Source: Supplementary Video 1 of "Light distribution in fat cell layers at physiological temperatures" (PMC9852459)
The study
The authors combine numerical models of light passing through layers of fat cells with optical coherence tomography of human and porcine fat slices and microscopy of rat abdominal fat in vivo, asking how packed, near-spherical fat cells distribute light and how treatments affect this.

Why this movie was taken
It appears to belong to the in vivo microscopy of abdominal fat in anaesthetised white male rats, with the fat drawn out through a laparotomy onto a steel surface and filmed in back reflectance. The camera was monochrome with a 10x objective (NA 0.25), recording at 25 frames per second. There is no fluorescent marker; grey level is light returned from the tissue. It is a single panel with no printed clock or scale bar. The caption gives only the video number, so it is unsure which light source was used (white light, 517 nm green LED or 632.8 nm laser) and whether the tissue is untreated, heated with hot saline (50 °C), pressed with a 200 µm fibre tip, or given the clearing agent PEG-300.

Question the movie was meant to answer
How is light distributed over the fat cell layer, and does the image change during the recording?

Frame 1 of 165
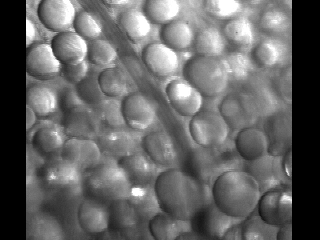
White adipocytes fill this piece of abdominal fat, each normally storing triglyceride in one large droplet that pushes the cytoplasm and nucleus into a thin rim and rounds the cell. In other work, the droplet's refractive index (about 1.46) exceeds that of the surrounding watery fluid (about 1.35), so each cell should act as a small ball lens. The cells bear this out: many have a dark margin on one side and a bright patch on the other, while neighbours at similar depth stay grey, so light is shared very unevenly across the layer.

A small blood vessel probably crosses between the cells as the dark, straight-sided band. Such vessels carry oxygen and fatty acids to and from fat, and haemoglobin would darken one, especially under green light. Its paler stretch could be a gap in the red-cell column or an overlying cell; one frame cannot show whether blood is flowing.

The adipocytes now look intact, smooth-edged and round rather than pressed into polygons, and blurred cells lie beneath sharper ones. No ruptured cell or pooled lipid is evident, but that does not tell us whether treatment has begun. The recording tests whether this light pattern holds or shifts as droplets, membranes or surrounding fluid change.

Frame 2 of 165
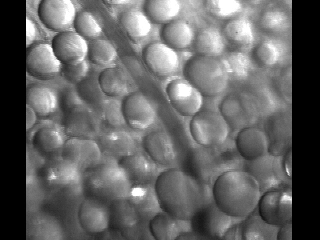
The adipocytes hold their shape and optical state over this interval. Each keeps the same smooth outline, dark margin and bright patch, so nothing suggests that the lipid droplets, membranes or surrounding fluid have changed. Cells and vessel shift together by a small fraction of a cell width, probably because breathing, pulse or handling nudges the exposed fat. The bright patches travel with their cells, as expected if each droplet shapes the light it returns.

Blood is probably flowing through the vessel. Fine lengthwise streaks inside its lumen rearrange between these two images more than any texture in the tissue beside it, as expected if red cells cross quickly and are smeared along their path. The paler stretch behaves differently: it stays beside the same adipocytes, with its sharp end unmoved. A plasma gap carried at about 1 mm/s, plausible for small vessels, would have moved about 40 µm in the 1/25 s between images. A fixed feature, such as an overlying cell, therefore fits better than a moving gap.

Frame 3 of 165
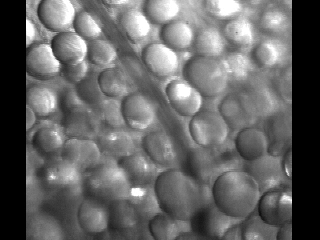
The adipocytes remain optically and structurally steady. Each keeps its round outline, dark margin and bright patch while the tissue again slips by a tiny fraction of a cell width, so there is still no sign of droplets coalescing, membranes failing or the surrounding fluid changing.

The vessel is the one place whose fine texture is replaced. The faint lengthwise streaks in its lumen form a new pattern, while the adipocytes beside it stay equally crisp, which argues against a general loss of focus. Red cells moving with the blood would do this: between two images they travel farther than the length of one streak, so no streak can be followed and the direction of flow cannot be read. The paler stretch keeps its contrast and its place, apart from this streaky flicker. That supports a fixed structure in front of or behind flowing blood rather than a plasma-rich segment mixing with red cells.

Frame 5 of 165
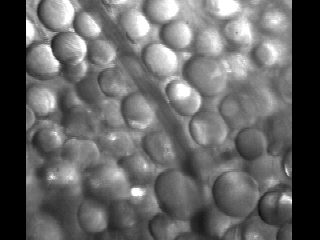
The adipocytes stay steady. Their outlines, dark margins and bright patches all persist, including the intense patch on the cell beside the vessel, so droplets, membranes and surrounding fluid still give no sign of responding to anything.

In the vessel, blood keeps moving past a fixed feature. The lengthwise streaks in the lumen have changed again, as expected of red cells in flow, while the paler stretch has neither faded nor travelled and its rounded end lies beside the same adipocytes. It has now held its place for about 0.13 s (frame 4 repeats frame 3), long enough for blood at 1 mm/s to carry a plasma gap some 130 µm. An overlying cell, a fold in the wall or a side branch feeding in plasma-rich blood could hold such a feature still while red cells pass.

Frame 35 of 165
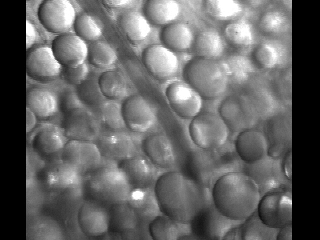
The adipocytes still show no lasting response after about 1.1 s (25 images per second, with every sixth stored frame a repeat). Their smooth outlines, dark margins and bright patches are all recognisable, so the droplets still bend light much as before, with no sign of swelling, fusion or clearing.

The fat keeps moving almost as one mechanical unit. Cells and vessel rock together, in step across the field, by roughly a fortieth of a cell width and return about every third image, or 8.3 cycles per second. The cause is uncertain. Mean heart rates of about 255–416 beats per minute in anaesthetised and conscious rats (PMC4244183) equal 4–7 per second, so this is fast for a heartbeat; vibration of the preparation or microscope could also do it, and a still faster vibration would look the same at this image rate. A slow drift has also begun, carrying the tissue about a sixteenth of a cell width since frame 5; breathing, gut movement or settling could drive it.

The vessel keeps its width. Its lumen streaks change with every new image, so blood is very likely flowing, while the paler stretch stays beside the same adipocytes and so is a fixed structure.

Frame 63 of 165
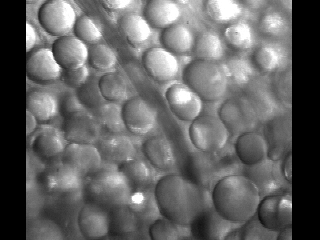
The slow drift carries the whole fat further in the same direction, by a little under a tenth of a cell width, without its adipocytes visibly remodelling. The fast rocking does not undo this shift and runs roughly across it, so a separate, slower process, probably breathing, gut movement or settling of the exposed fat, is moving the tissue as well. Cells and vessel keep nearly the same spacing, as expected if connective tissue carries them together.

Adipocyte outlines and main bright patches persist, so the droplets still appear intact. Only fine glints have changed as the tissue drifted: a deeper cell's main glint has lost about a third of its contrast while another appears at its margin, and the lower crescent of a cell beside the vessel is slightly weaker. A small change in tilt, depth or position under the light probably explains this, since the lens-like cells redirect light with small changes in angle.

The vessel keeps its calibre and its paler stretch in place. Streaks in the lumen keep changing from image to image, and they also run through the paler stretch, so moving red cells pass that point rather than leaving a gap there.

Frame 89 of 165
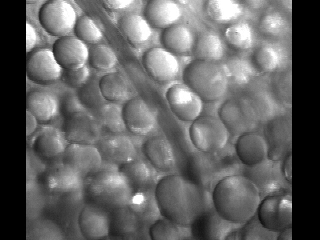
The adipocytes remain in the same structural and optical state for nearly another second, to about 2.9 s into the recording. Their round outlines, dark margins and main bright patches persist, so the lipid droplets still act as intact lenses, with no visible swelling, fusion or clearing. That does not exclude treatment, since clearing agents usually need minutes to diffuse into tissue.

The slow drift has almost stopped: the fat now holds near its displaced position and the remaining change is within the fast rocking. The deeper cell's glint stays dim while the tissue is held there. That fits a changed angle or position under the light better than a change inside the droplet, although this interval alone cannot separate them.

The vessel keeps its calibre, and its paler stretch stays beside the same adipocytes. Streaks in the lumen keep being replaced, at the same strength as before and more strongly than any texture in the tissue alongside, so blood flow continues.

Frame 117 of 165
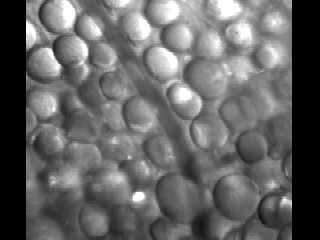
The slow tissue movement has reversed. About 3.9 s into the recording the fat has come back toward its starting position by roughly a twentieth of a cell width, along the line it drifted out on. One-way settling cannot do this, so breathing, gut movement or handling is more likely to be at work.

The adipocytes show no remodelling while this happens. Their round outlines, dark margins and main bright patches persist, with no visible swelling, fusion or clearing. The deeper cell's main glint, which had dimmed as the fat drifted out, recovers about half of its lost contrast as the fat returns. A reversible glint fits a change of tilt, depth or position under the light, and argues against a lasting change in lipid or membrane.

The vessel keeps its calibre and its stationary paler stretch, and its lumen streaks keep changing as red cells flow past.

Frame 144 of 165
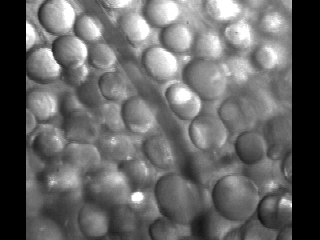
The slow movement turns round again in this interval. The fat continues back toward its starting position until about frames 131–135 (4.3–4.5 s), then heads out once more, so by frame 144 (4.8 s) it lies close to where it was at frame 117. Such back-and-forth motion fits gut movement, handling or slow, irregular breathing rather than steady settling.

The adipocytes stay structurally stable, each keeping its round outline, dark margin and main bright patch, with no visible swelling, fusion or clearing. Fine glints are less stable and follow the tissue. Those inside the small adipocyte beside the vessel brighten as the fat returns and also flicker within the fast rocking while its outline holds, and the deeper cell's glint peaks near the turning point and fades again as the fat moves out. The droplets are probably redirecting light as the cells tilt or change depth slightly.

The vessel keeps its calibre, and its paler stretch remains beside the same adipocytes while the lumen streaks keep changing with the flowing blood.

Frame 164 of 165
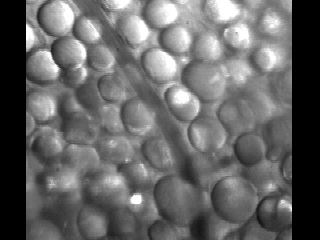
The fat has moved out again as a whole, by roughly a twentieth of a cell width, and now lies about as far from its start as at any time in the recording (about 5.4 s). The adipocytes keep their round outlines and main bright patches, so the droplets still act as intact lenses. The small adipocyte beside the vessel has lost most of its inner glints again without changing shape, and the deeper cell's glint has dimmed to the level it had during the earlier outward hold. That repeat fits tilt, depth or position under the light rather than lipid remodelling.

The vessel keeps its calibre. The small dark speck at its edge is not part of it, because it stays fixed in the image while the tissue slides beneath, as dust in the optics would. The paler stretch remains in place, and the lumen streaks are still replaced from image to image, so blood is still flowing, in a direction the movie cannot show.

Overall, the cells distribute light unevenly but stably; only fine glints vary with movement, and no treatment response is visible.

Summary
White adipocytes store triglyceride in a single large droplet that rounds the cell and bends light more than the watery fluid around it. Each cell therefore probably acts as a small lens, as reported for porcine fat (PMC9188595), which fits its dark margin and bright patch. Over 165 frames (about 5.5 s, because every sixth frame is a repeat of a 25-per-second recording), the cells kept their outlines and main bright patches. None visibly swelled, fused, burst or cleared.

The fat moved almost as one tissue. A fast rocking of 8.3 cycles per second and about a fortieth of a cell width ran in step across the field; pulse or equipment vibration could cause it. A slower movement of about a sixth of a cell width went out until about frames 80–100 (2.6–3.3 s), partly back until about frames 131–135 (4.3–4.5 s), then out again by frame 164. Fine glints dimmed and recovered with this slow movement, probably through changes of tilt, depth or position under the light. The blood vessel kept its calibre and a stationary paler stretch, and fine lengthwise streaks in its lumen were replaced in image after image, which is good evidence that blood was flowing.

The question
This movie answers the question partly. Light is shared very unevenly: frame 1 already shows bright cells beside grey ones, and bright patches within single cells. This pattern persists: once tissue movement is removed, brightness averaged over about half a cell width differs between frames 1 and 164 by only about 2% typically and 10% at most. Fine glints do change, but reversibly: the deeper cell's glint fades between frames 35 and 89, recovers by frame 138 and fades again by frame 164. There is no progressive change that would suggest a treatment response. Back reflectance shows light returned to the camera, not light delivered deeper, and surface reflection or illumination angle also contributes. Without the light source, treatment or a control, stability cannot be assigned to a condition.

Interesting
1. The tissue moves on two time scales, and neither has a proven cause. The rocking exceeds the mean heart rates of 255–416 per minute reported in rats (PMC4244183), and the slow movement, with about 4.4 s out and back, is slow for rat breathing, so vibration, gut motility or handling may contribute. Both movements are clear; their causes are not. Recording ECG, respiration and gut movement with faster, longer movies would test this.

2. The vessel is very probably perfused, while its paler stretch stays beside the same adipocytes. Streaks change within the paler stretch too, so it is not a plasma gap. An overlying cell, wall fold, side-branch inflow or light returned by a cell beneath could explain it. Flow speed and direction remain unknown, since the streaks change completely between images. High-speed imaging with labelled red cells or plasma dextran, plus focal sectioning, would separate these.

3. Adipocytes vary widely in size, and small round profiles lie beside or over larger ones. They could be young adipocytes, caps of deeper cells or free lipid droplets. The size range is clear, their identity is not. Optical sectioning with lipid, membrane and nuclear stains would tell, since free droplets lack a nucleus and plasma membrane.

